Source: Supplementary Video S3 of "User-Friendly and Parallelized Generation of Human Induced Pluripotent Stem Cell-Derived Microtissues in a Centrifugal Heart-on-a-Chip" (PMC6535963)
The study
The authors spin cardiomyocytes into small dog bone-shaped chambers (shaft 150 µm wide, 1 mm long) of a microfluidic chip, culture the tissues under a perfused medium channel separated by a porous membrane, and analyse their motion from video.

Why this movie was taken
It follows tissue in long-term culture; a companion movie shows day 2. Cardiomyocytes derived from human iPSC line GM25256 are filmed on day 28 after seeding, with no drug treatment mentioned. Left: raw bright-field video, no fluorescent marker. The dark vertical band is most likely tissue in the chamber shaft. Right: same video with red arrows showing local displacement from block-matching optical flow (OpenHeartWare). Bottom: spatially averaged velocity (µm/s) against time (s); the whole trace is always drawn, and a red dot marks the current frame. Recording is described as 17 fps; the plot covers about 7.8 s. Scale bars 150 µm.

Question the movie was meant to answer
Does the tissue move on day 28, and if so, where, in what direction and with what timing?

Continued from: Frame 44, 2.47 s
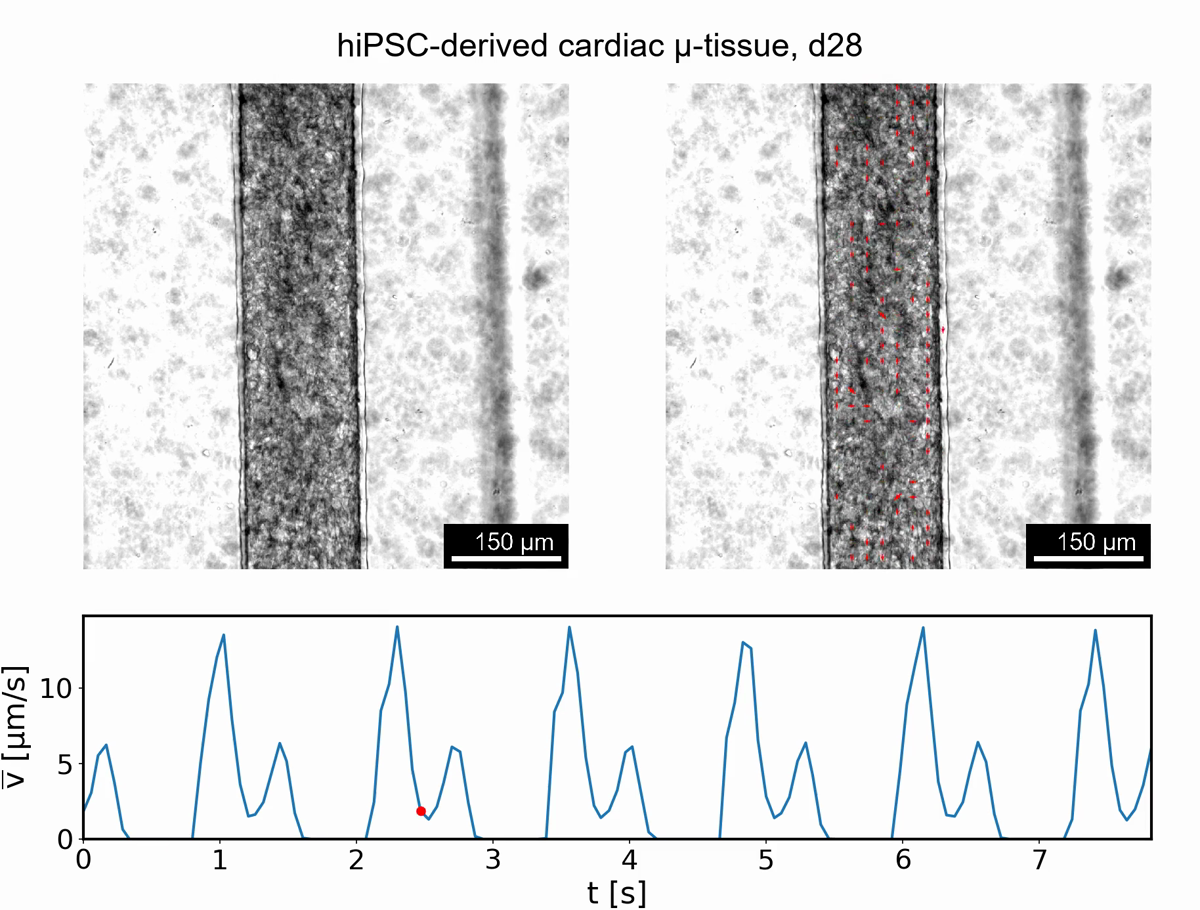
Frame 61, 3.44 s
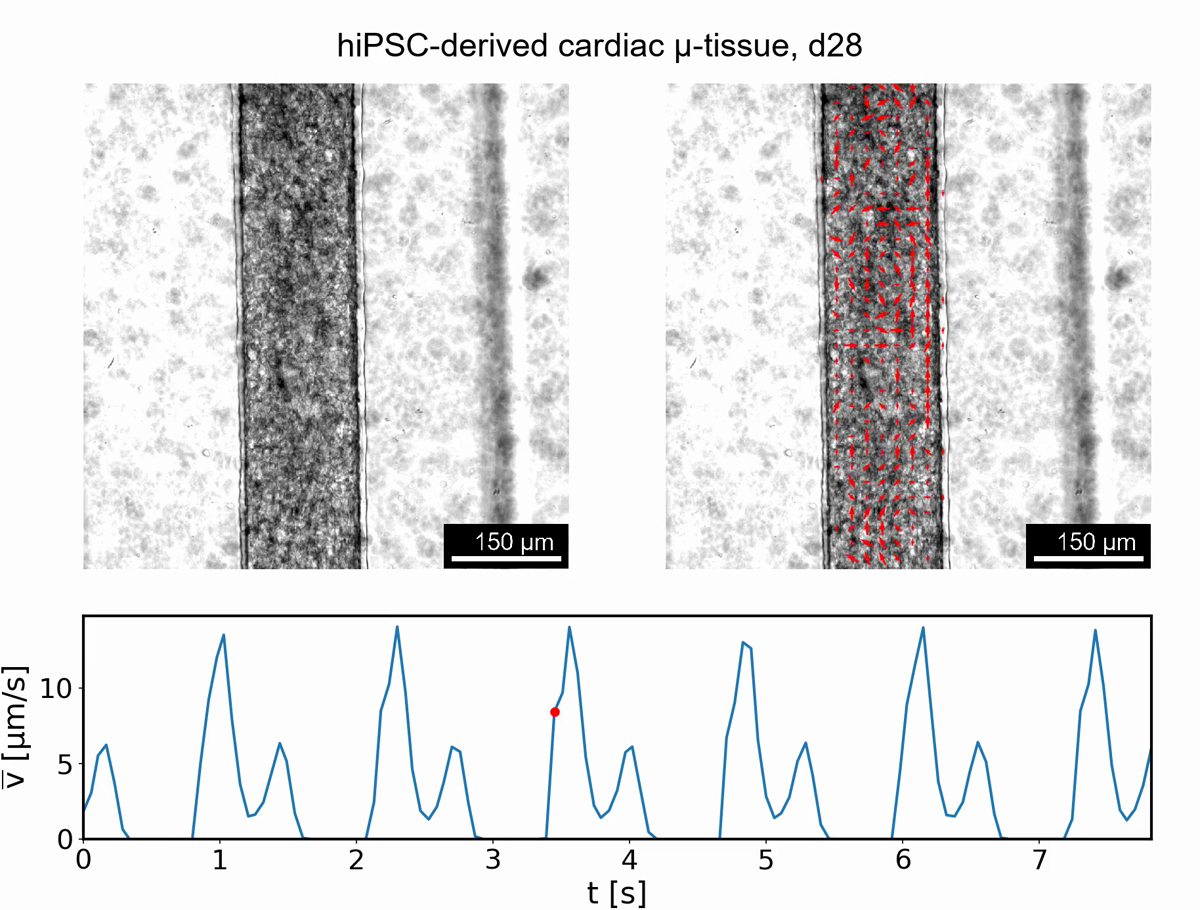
The cardiomyocytes relax from the second beat, rest and launch a third, probably as calcium is cleared and a new action potential then releases it again. Mean speed dips to about 1.3 µm/s, reaches 6 µm/s near 2.70 s and falls to zero by about 2.9 s. The side band recoils toward end A while the opposite edge recoils toward end B, with sideways motion between them at peak speed, so the loop traced in contraction runs backward. By 2.81 s motion persists mainly in the middle of the strip just inside the side band, and in a smaller patch nearer end B.

After about 0.5 s without detectable motion, speed jumps from zero to about 8.5 µm/s. This frame catches the turn: most of the side edge moves toward end A in the opening shift, while many cells inside the strip already move toward end B. Both sides take part, so no delay between them is resolved, and the camera may simply have caught this onset at a later phase than the last.

Onsets again fall about 1.3 s apart, consistent with a steady spontaneous pacemaker, although motion cannot reveal its location.

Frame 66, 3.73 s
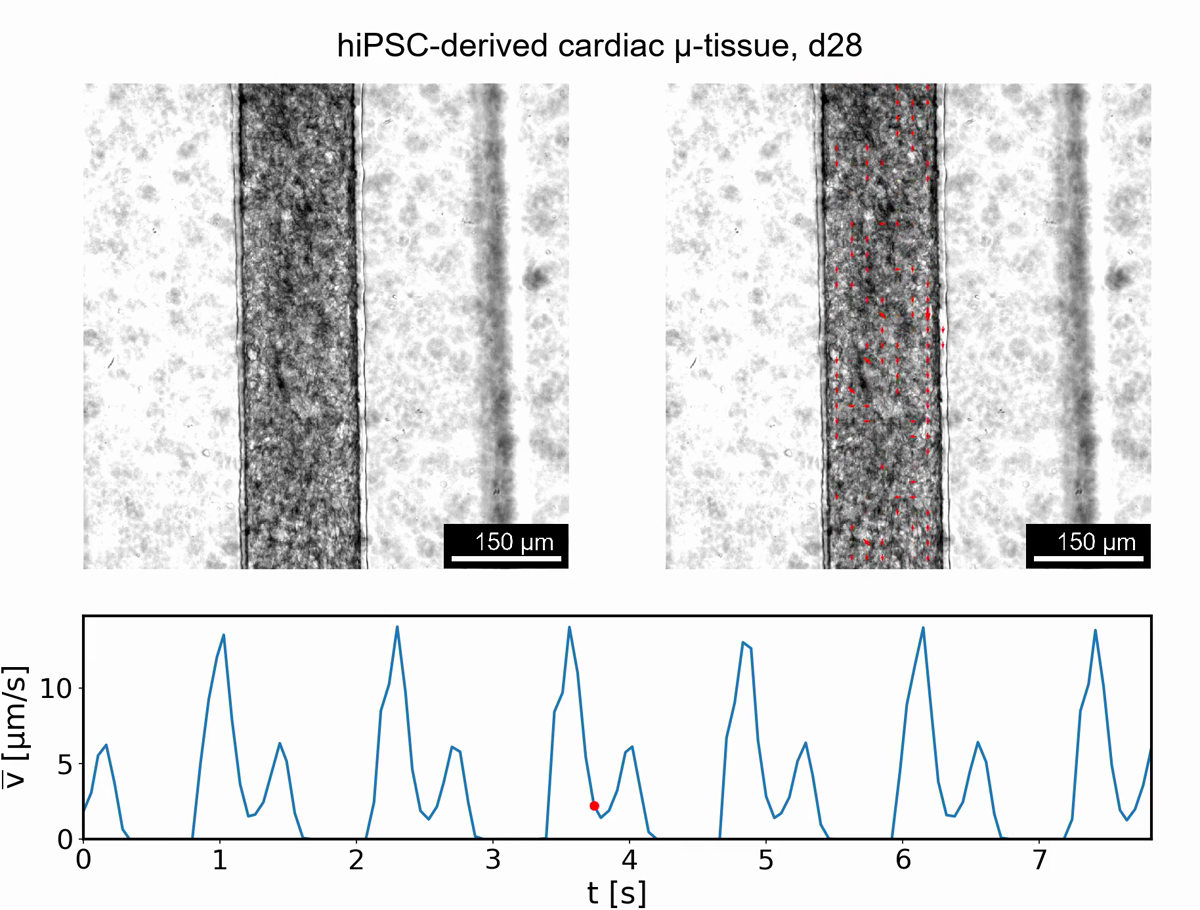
The cardiomyocytes complete most of their third full shortening and approach peak contraction, probably as cross-bridge force comes to match the resistance of stretched matrix and anchored ends. Mean speed rises from 8.5 to 14 µm/s at 3.56 s and falls to about 2.2 µm/s by 3.73 s, adding up to roughly 3 µm of average travel, as in the two earlier strokes.

The rise slows near 9.7 µm/s at 3.50 s, while most cells move toward end B but part of the edge is still finishing its shift toward end A. Cells that go out and come back within the two frame intervals an arrow spans would register little speed, which may explain the pause. Oblique and sideways motion joins at peak speed. It probably closes the loop between the two sides: the strip widens in some stretches and narrows in others, with almost no average widening, so overall sideways bulging from shortening is not evident between its walls.

Motion again fades first toward both ends of the visible stretch and lasts longest around its middle and along the side band. The third repeat favours lasting mechanical differences within the tissue, with no visible weakening from beat to beat.

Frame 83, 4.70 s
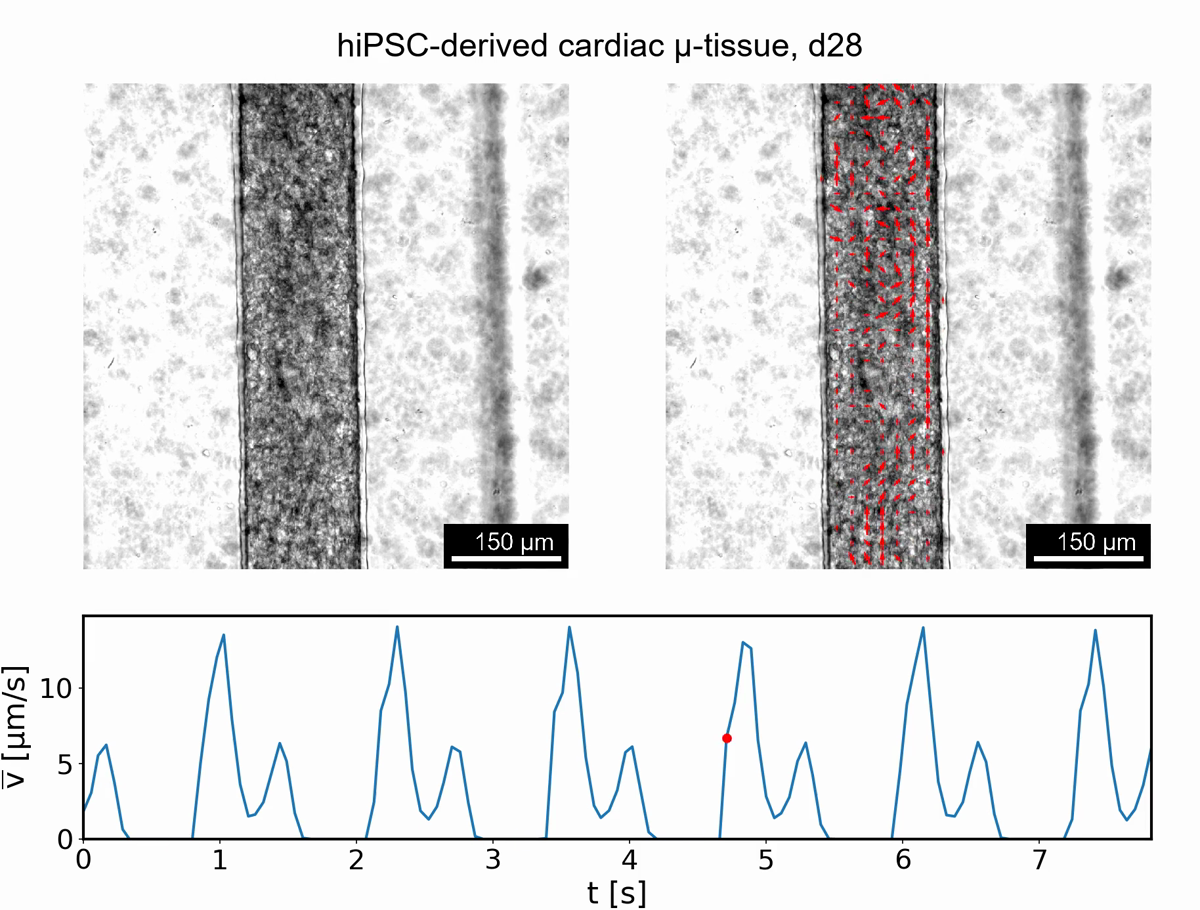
The cardiomyocytes relax from the third beat, rest and begin a fourth, probably as SERCA and the sodium-calcium exchanger clear calcium before a new action potential releases it again. Mean speed dips to about 1.4 µm/s, peaks near 6 µm/s at about 4.0 s, and reaches zero by about 4.19 s. No motion is detected for about 0.45 s before speed jumps to 6.7 µm/s.

Relaxation again reverses the main stroke over most of the strip: the side band goes back toward end A, the opposite edge toward end B. It does not retrace the opening shift. Late in relaxation, at 4.07 s, the longest lengthwise arrows lie slightly inside the side band; at the new onset, the longest run along its very edge, farther down the shaft. Both sets point toward end A but differ in cause: the first is probably recoil, the second the start of a new pull. Direction alone would therefore mislead about phase here.

The new motion spans the strip's width, with some inner cells already turning obliquely, so no delay between the sides is resolved. A third onset interval near 1.3 s favours a steady intrinsic rhythm.

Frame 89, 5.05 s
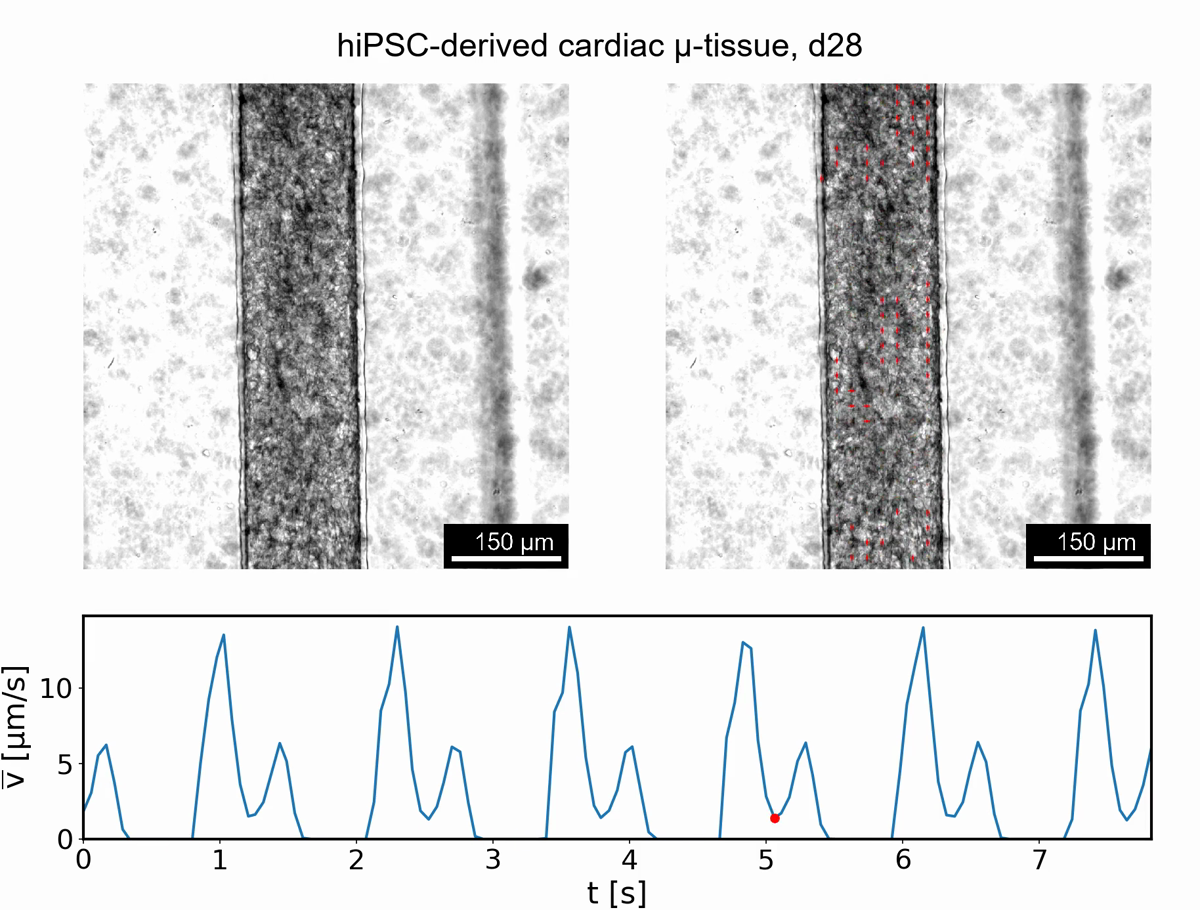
The cardiomyocytes complete their fourth full shortening and turn toward relaxation, probably as myosin force comes into balance with the stretched matrix and then begins to fall. Mean speed rises from 6.7 to about 13 µm/s, stays near that for two frames, then falls to about 1.4 µm/s. The peak is slightly lower and blunter than before, but the trace still adds up to roughly 3 µm of average travel, so the camera probably straddled the fastest moment and the beat did not weaken.

The side band again ends displaced toward end B and the middle of the opposite edge toward end A, with sideways motion joining near peak speed. Lengthwise motion in the middle of the side band persists longest, to 4.99 s. By 5.05 s that run has shrunk, while short lengthwise arrows appear near both ends of the visible stretch.

The two ends are not alike. Near end A the side band starts back toward A while its middle is only just reaching its farthest point; near end B the cells still creep the way they were going. One region's return thus overlaps another's last contraction, which keeps the dip above zero.

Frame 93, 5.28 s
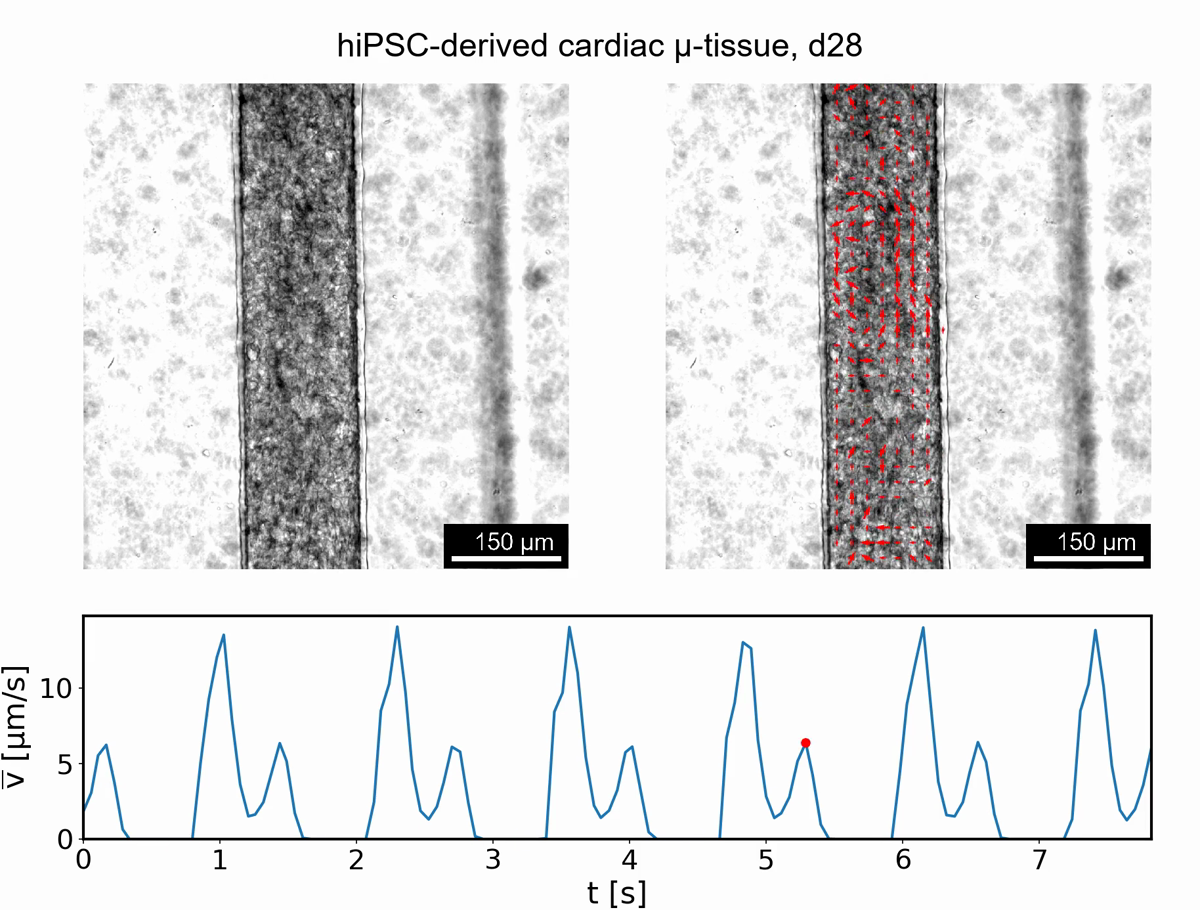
The cardiomyocytes move into the fastest part of their fourth relaxation, probably because falling calcium lets more cross-bridges detach while stretched matrix recoils. Mean speed climbs from about 1.4 to 6.3 µm/s over four frames, roughly 0.8 µm of average travel, more gradually than in contraction.

Release does not begin everywhere together. The side band near end A moves back toward A first, growing from the small arrows already seen at the dip, and its motion then extends toward the middle. Meanwhile the stretch between that end and the middle, already longer than at rest, lengthens by roughly another 0.4 µm, because the middle is still held back by shortened cells farther toward end B. The opposite edge recoils the other way, toward end B.

The longest arrows lie nearer end A at 5.22 s but around the middle and across to the opposite side by 5.28 s, a shift of about 100 µm in one frame. At about 2 mm/s, this is far slower than the roughly 25 cm/s conduction measured in one hiPSC-derived heart patch (PMC5705709), so uneven calcium clearance or a mechanical handover between neighbours is likelier.

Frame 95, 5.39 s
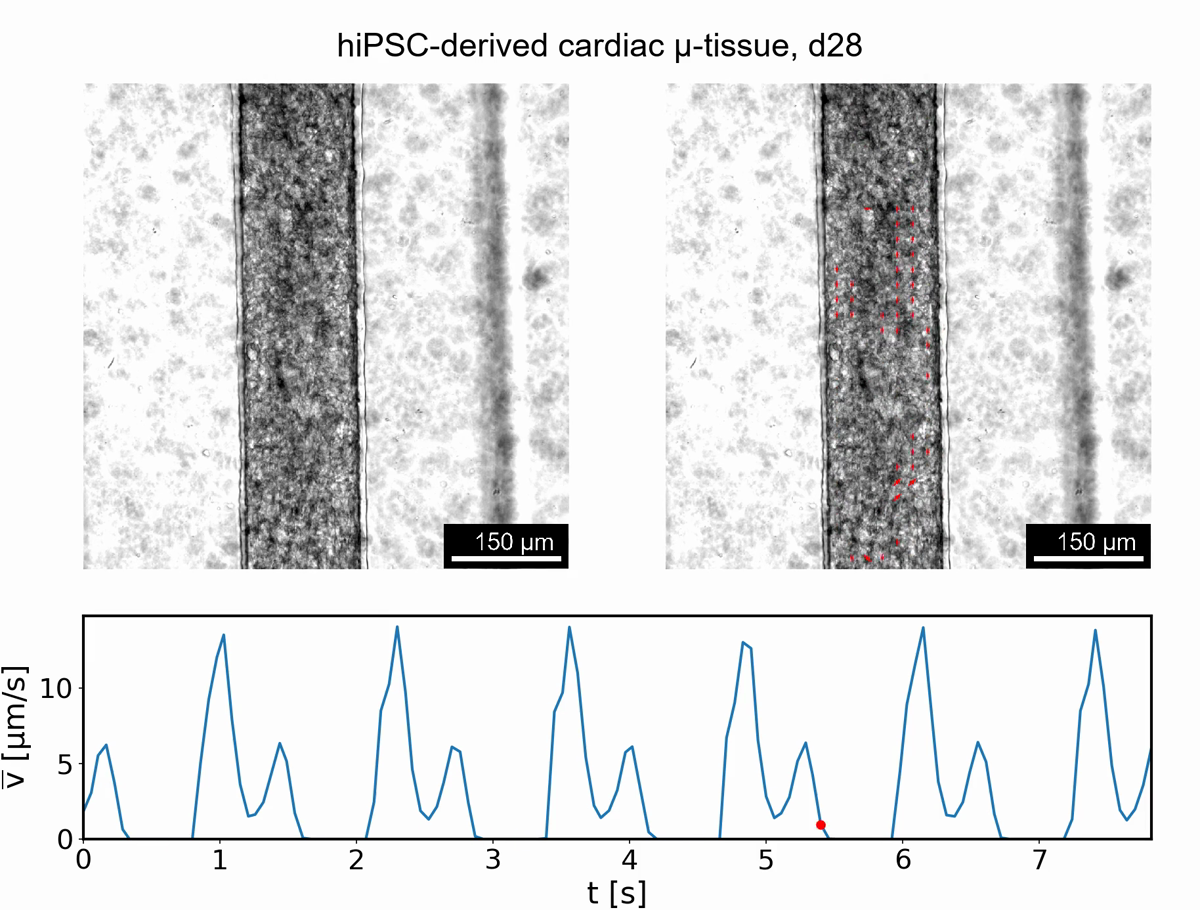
The cardiomyocytes are finishing their fourth relaxation, probably because few cross-bridges remain attached and the stretched matrix has nearly recoiled. Mean speed falls from about 6.3 to 4.3 and then 1 µm/s, adding only about 0.5 µm of average travel.

Sideways motion dies first and the stretch near end A goes quiet. At 5.33 s the fastest cells still move lengthwise toward end A in the middle of the strip, just inside the side band, while a smaller run along the opposite edge returns toward end B. By 5.39 s both runs are reduced to short arrows, and a separate patch nearer end B still moves, partly obliquely. Late motion persisted in similar places in earlier relaxations, which makes random tracking error less likely and favours fixed differences in stiffness, attachment or calcium clearance.

Passive recoil would normally fade gradually. The remaining arrows are nearly equal and short, so they probably sit at the smallest detectable step. At 5.39 s the cells still lie about 0.24 µm from rest on average, about a fifth of their peak displacement, so some slower lengthening remains.

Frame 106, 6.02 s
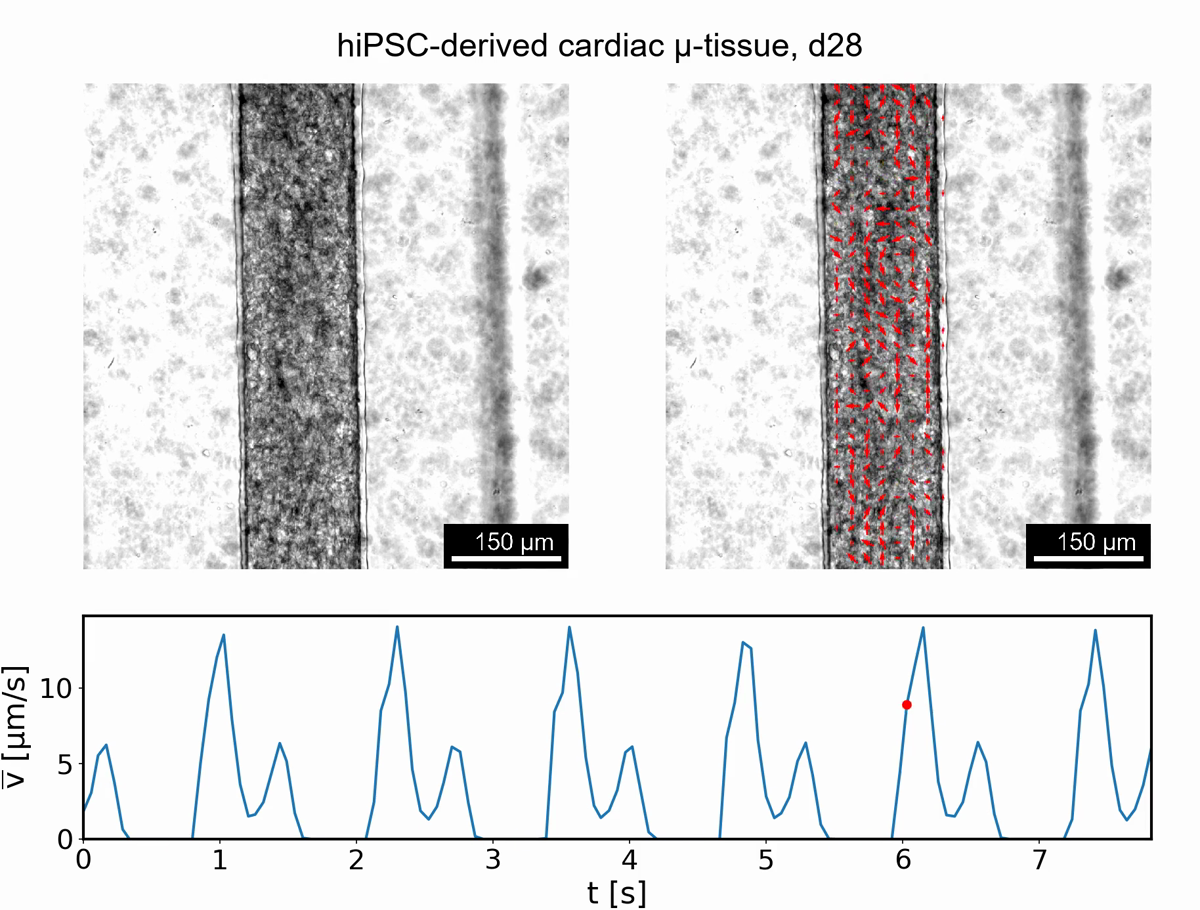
The cardiomyocytes finish relaxing, rest for about 0.45 s and start a fifth contraction, probably as slow pacemaker depolarisation reaches threshold and triggers another calcium release. No motion is detected at 5.51 or 5.74 s; mean speed then leaves zero after 5.91 s and reaches about 8.9 µm/s. Four onset intervals now all lie near 1.3 s, varying by no more than about a frame, so any irregularity in the rhythm is too small to resolve here.

The stroke again opens with nearly the whole strip moving toward end A, at 5.96 s, by just under 0.4 µm on average. One frame later this frame catches nearly the same phase as 0.92 s: cells along the side edge still move mostly toward A, while a run roughly 40 µm inside has already turned toward end B and the middle moves obliquely. Neighbouring layers therefore shear past each other because the interior reverses before the edge, perhaps through differences in alignment, attachment or timing of force. The texture itself, followed from its rest position, shows the same order, which makes mistracking of a repeating pattern an unlikely explanation.

